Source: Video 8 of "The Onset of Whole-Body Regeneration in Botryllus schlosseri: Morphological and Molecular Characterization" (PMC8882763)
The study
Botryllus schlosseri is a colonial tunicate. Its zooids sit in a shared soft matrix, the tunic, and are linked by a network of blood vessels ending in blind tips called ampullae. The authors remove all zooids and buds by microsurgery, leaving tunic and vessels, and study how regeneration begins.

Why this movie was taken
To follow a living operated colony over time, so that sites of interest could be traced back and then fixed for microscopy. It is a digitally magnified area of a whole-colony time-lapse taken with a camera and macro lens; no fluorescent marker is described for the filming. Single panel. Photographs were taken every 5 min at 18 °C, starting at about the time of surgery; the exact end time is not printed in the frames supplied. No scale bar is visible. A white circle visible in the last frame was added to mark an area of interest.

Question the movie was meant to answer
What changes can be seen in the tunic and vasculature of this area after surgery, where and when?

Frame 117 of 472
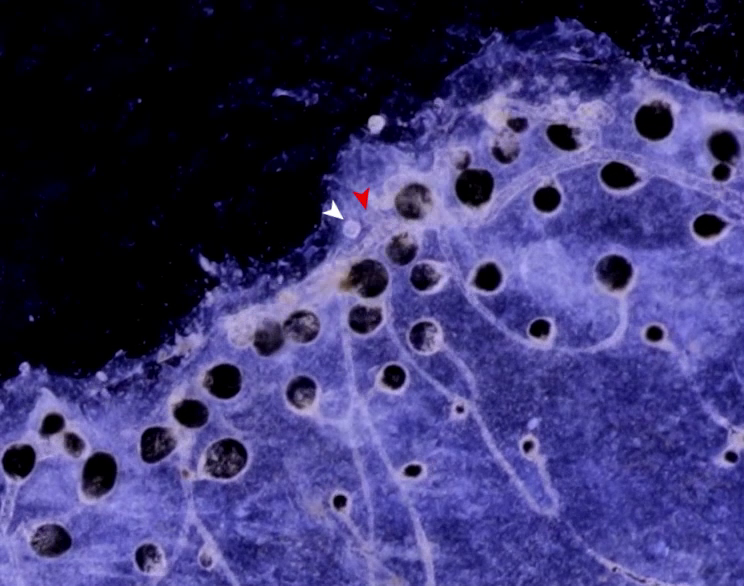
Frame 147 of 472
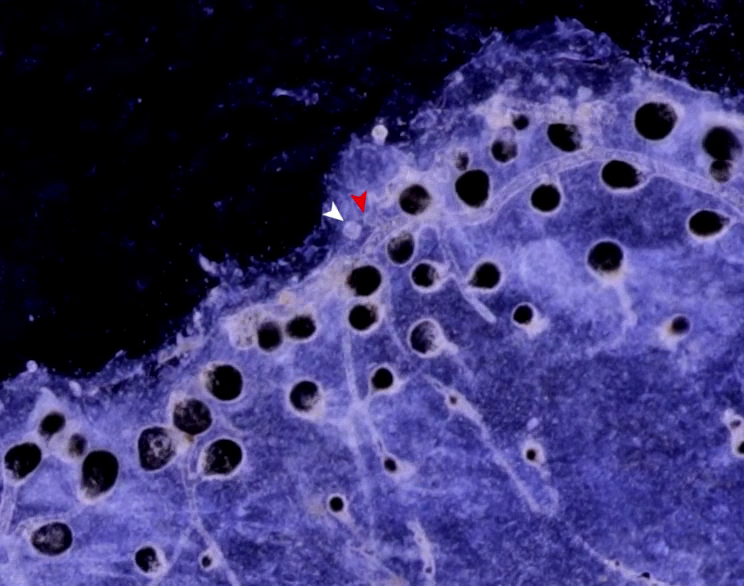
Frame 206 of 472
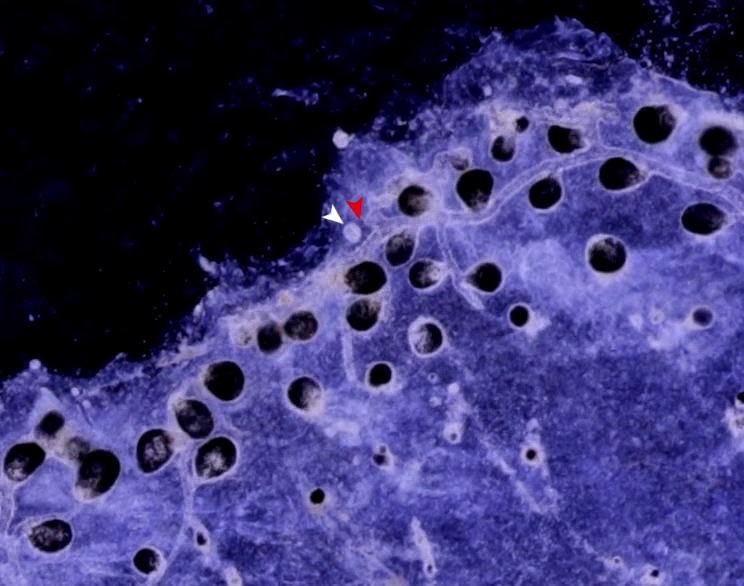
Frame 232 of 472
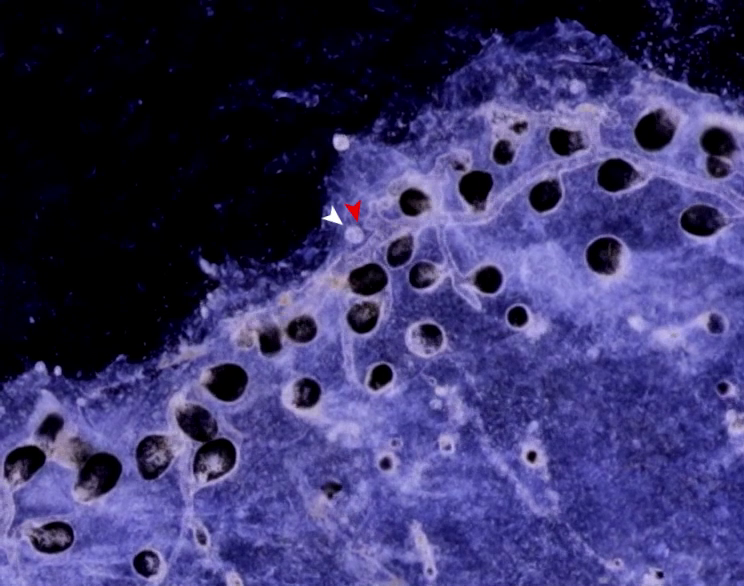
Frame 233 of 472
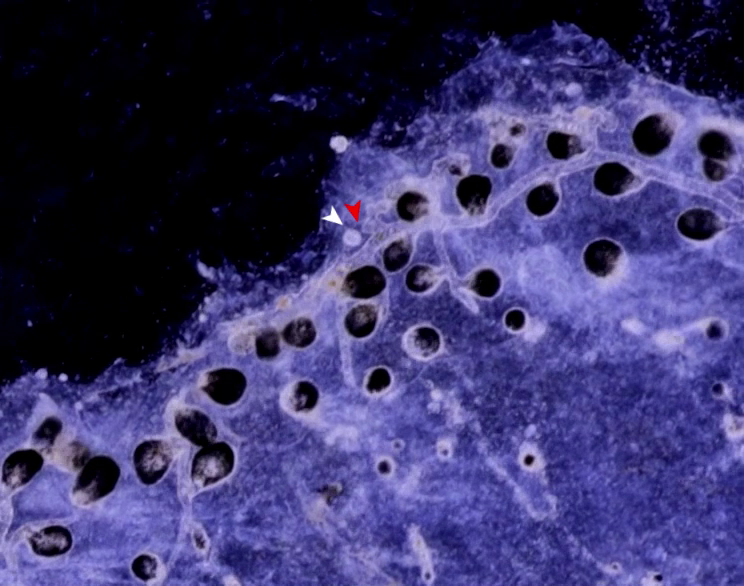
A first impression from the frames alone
Two detached ampullae travel through the tunic and meet. Seen: an ampulla once joined to the curved vessel shrinks, loses its link and drifts steadily sideways. A second small ampulla that began several of its own diameters deeper moves toward the margin. By about 331-337 they appear to touch, and the pair then passes out of the field. Nearby tunic texture does not show matching displacement. Inference: isolated ampullae may migrate actively and perhaps attract one another, or both may be pulled by the same unseen retracting strand. Re-fusion of fragments would be a way to rebuild a network from pieces.

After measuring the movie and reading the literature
Two drifting vessel tips meet and stay together
After all the animals were cut out of a sea-squirt colony, two small vessel tips with no visible connection moved towards each other through the jelly-like tunic, met in the image and stayed side by side until they left the picture, but this was one of three nearby pairs measured, so it does not show that such tips attract each other or truly join.

What is untested comes first. The cause of the movement, attraction and fusion of lumens cannot be tested in this cropped film, and B's origin lies outside it. What is seen is one meeting, in 1 of 3 measured pairs.

When the zooids of Botryllus are cut away, the vessels left in the tunic are remodelled. Ampulla A starts on a vessel that thins from about frame 108 and is gone by 124. It then moves through nearly still tunic: tunic shifts are about 1 px or less outside two specimen jumps, which I removed. A travels from x 652 at frame 116 to x 700 at 204. A second body, B, enters at the right edge near 198. The deep ampulla present at the start had left the field at about 164, so the two should not be joined into one track.

From 212 to 322 the centres close from 81 to 18 px. Separation then holds at 17.6-17.8 px while both shift the same way, and they remain adjacent until they leave the frame. This argues for contact rather than crossing at different depths, though only about ten frames precede the specimen jump at 331-332 and A is clipped afterwards. The film is paused at 262-312 and about 342-390.

Did they fuse? Across that jump the bright wall between them falls from above 120 to below 35 grey levels. Yet two lobes and a thin line remain. A shared lumen cannot be told from close apposition.

Was there attraction? Several measurements speak against it. C and v went from 27.7 to 31.3 px apart without meeting. A's heading was 68 degrees off B in the last approach. Three of five other detached-looking bodies hardly moved. One fact is mildly for it: v and w narrowed from 44.7 to 31.4 px (all). A moves away from its visible remnant, but strands beyond the frame cannot be excluded. Five other movies gave no second example by eye; in Movie 9, touching ampullae separate again.

The source reports vascular remodelling and cites active ampulla migration; I did not find this pair in the passages read or in Fig. 2. The nearest opened paper describes vessel regression and bud tissue migrating back to vessels in this species. Others describe new connections between isolated ampullae and fusion of touching ampullae. The likeliest reading is ordinary remodelling with a chance meeting. What is left as new is one tracked meeting of two free-looking ampullae. The uncropped colony film and dye in one ampulla would decide the rest.

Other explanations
1. Specific mutual attraction (about 8%). For: A-B headings within 41 and 14 degrees of the line in 236-260; v-w also narrowed from 44.7 to 31.4 px. Against: only 1 of 3 pairs met; C-v went from 27.7 to 31.3 px in 240-331 without meeting; A's heading was 68 degrees off B in 313-322; A moved before B was in view; the A-B pair was selected because it met.
2. Pulling by an unseen or out-of-field strand (about 25%). For: B's pale tail lies towards the right edge at 226-240 and vessel remnants lie there; the pair later moves right, out of field. Against: no strand seen between them or ahead of A. Cannot be excluded.
3. Optical overlap at different depths (about 5%). For: wall contrast lost at 332. Against: separation plateau with a bright wall, then joint shift.
4. Drift or editing as the cause of approach (under 2%): excluded by registration.
5. A shared lumen is a possible outcome, not a rival cause (about 20%). The wall darkens exactly across the disturbed step 331-332, with A clipped, while two lobes and a thin line remain.

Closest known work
Nearest: PMC8675491 (opened, passages): B. schlosseri after zooid removal; vessels regress and re-extend over about 24 h; left-behind bud tissue migrates through the tunic and restores contact with vessels. Same: species, operation, time-lapse, movement through tunic. Different: the migrating object is bud tissue. Left as new: one tracked meeting of two free-looking ampullae.
PMC4755014 (opened, passages): Botrylloides leachii; new connections form between isolated ampullae within about 24 h, then condense. Different genus; no free pair tracked in the passages read.
PMC3988187 (opened, passages): touching ampullae fuse by anastomosis in B. schlosseri parabionts. Different: not detached pieces.
PMC7477574 (opened, passages): B. diegensis vessel fragments remodel and condense; no pair tracking in passages read.
PMC8882763 (opened): source. Tiozzo 2008c is known only through the source's citation and was not opened.

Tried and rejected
Drift as cause of approach: rejected by registration in two regions. Crossing at different depths: disfavoured by the plateau. Exchange of contents: rejected as evidence, because B pales from 312, before contact, then darkens again. Attraction as a general rule: C-v did not close. Automatic tracking of B after 332 collapsed onto A (false separations of 0-12 px); replaced with distance-map peaks, themselves clipped for A. Field-wide dark-spot tracks (183) include much texture, so no population statistic is claimed. The hand-seeded track of G is unreliable once it breaks up at about 235. Movie 7's round pale body was not counted, as it is not clearly an ampulla.

